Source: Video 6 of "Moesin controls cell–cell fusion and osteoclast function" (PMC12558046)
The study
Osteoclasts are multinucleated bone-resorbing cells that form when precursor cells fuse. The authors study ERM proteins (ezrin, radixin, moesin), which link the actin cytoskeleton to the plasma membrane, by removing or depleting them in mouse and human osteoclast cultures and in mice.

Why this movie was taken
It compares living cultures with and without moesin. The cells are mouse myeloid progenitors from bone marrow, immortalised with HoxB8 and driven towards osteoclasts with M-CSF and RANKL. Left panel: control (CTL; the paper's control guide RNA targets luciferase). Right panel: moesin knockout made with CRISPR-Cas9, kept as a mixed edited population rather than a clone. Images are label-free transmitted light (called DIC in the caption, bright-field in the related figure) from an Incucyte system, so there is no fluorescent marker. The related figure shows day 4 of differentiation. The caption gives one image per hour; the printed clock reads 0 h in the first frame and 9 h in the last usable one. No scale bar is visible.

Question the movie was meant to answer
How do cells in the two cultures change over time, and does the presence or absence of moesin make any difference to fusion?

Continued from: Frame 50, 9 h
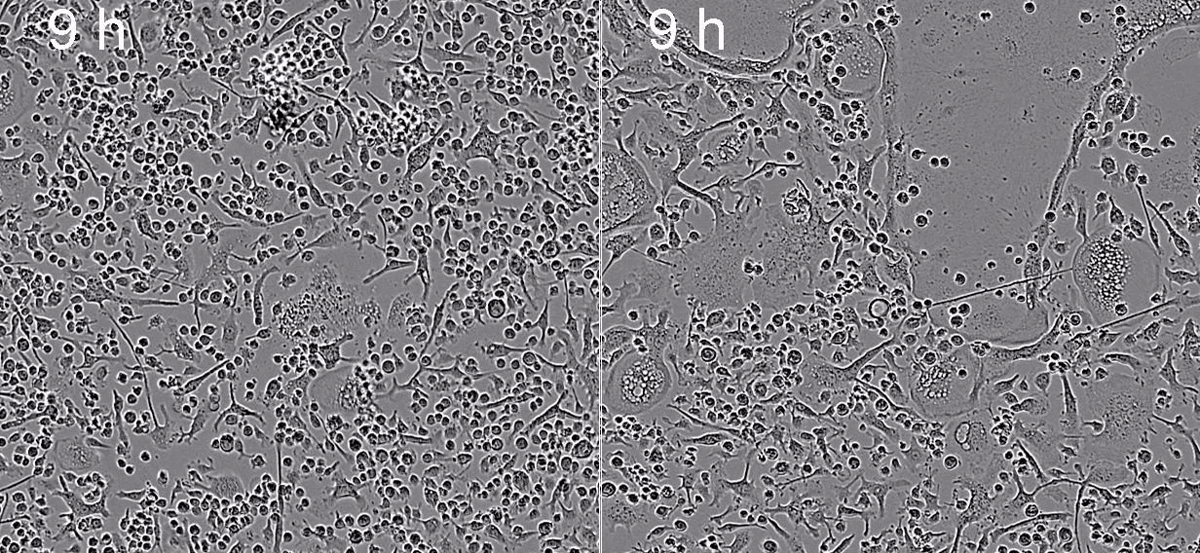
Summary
Osteoclasts form when myeloid precursors, under M-CSF and RANKL, adhere, merge membranes and pool their nuclei. They then spread a thin, actin-supported lamella. At 0 h both cultures already held large cells, with more in the moesin-knockout field and mostly rounded precursors in the control. Knockout cells mainly remodelled edges and contacts until 4 h, while a smooth expanse pushed its convex border forward each hour. At 5 h, bright-edged cells flanking it had given way to granular material continuous with it, the best candidate for fusion into a giant. Probable nuclei lie along its flanks, so it is very likely a cell. By 8–9 h, a neighbouring cell had become broad, with many round bodies, probably nuclei and some vacuoles.

Loss ran alongside growth in both cultures. Between 6 and 7 h a control giant collapsed, and so did the knockout giant next to the largest one, leaving bare ground. The control remnants stayed attached and had flattened by 9 h. A smaller control osteoclast spread widely at 8 h and was nearly gone at 9 h, while another control cell was spreading nearby.

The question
The movie answers partly. Both cultures remodel within hours, and the knockout field holds more and broader multinucleated-looking cells (compare 0, 3, 5, 8 and 9 h). Its likely growth events come at 4–5 h and 7–9 h. This fits moesin restraining fusion, as does other work in which weakening ERM-mediated attachment of membrane to cortex promoted osteoclast fusion [PMC12312182]. That mechanism is not settled, because macrophages lacking all three ERM proteins kept normal cortex attachment [PMC11535515]. The control giant at 5 h shows that moesin does not prevent large osteoclasts from forming, and control osteoclasts also appear or spread at 3 h and 9 h.

The movie does not show that fusion itself is faster. The knockout was ahead at 0 h, no membrane merger was caught, and spreading could mimic fusion. Fields shifted, by up to about half the view in the control, so cells there can be followed only in part. Local density differed, and one field represents an edited pool. Collapse in both cultures also changes the count of giants independently of fusion.

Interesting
1. A giant collapsed in each culture between 6 and 7 h, and the control remnants stayed attached and flattened again. This could be apoptosis, retraction or fission into smaller living cells, as described for osteoclasts in vivo [PMC7938889]. I am confident of both collapses, not of their cause. Nuclear and membrane labels with a caspase reporter, imaged every few minutes in many cells, would separate these and test whether moesin affects survival.

2. Round bodies in the small control osteoclast became clearly larger within an hour, at 8 h, just before its loss; two knockout cells also hold prominent ones at 9 h. Such fast swelling suggests vacuoles in the control cell, while the knockout bodies may be nuclei gathered by fusion, vacuoles or both. My confidence is moderate for the control cell and low for the others. H2B-fluorescent protein plus dextran or an acidic-compartment dye would distinguish them.

3. A straight process spans the lower edge of the knockout expanse at 7–9 h, apparently reaching the neighbouring osteoclast at the end. An elongated cell lay along that edge at 5–6 h, so the process is probably that cell drawn thin, or its retraction fibre. A tunnelling-nanotube-like bridge, a structure proposed to act early in myeloid fusion [PMC8429379], is possible, but my confidence in it is low. Confocal actin and membrane imaging with cytoplasmic dye transfer, plus moesin rescue, would test this.

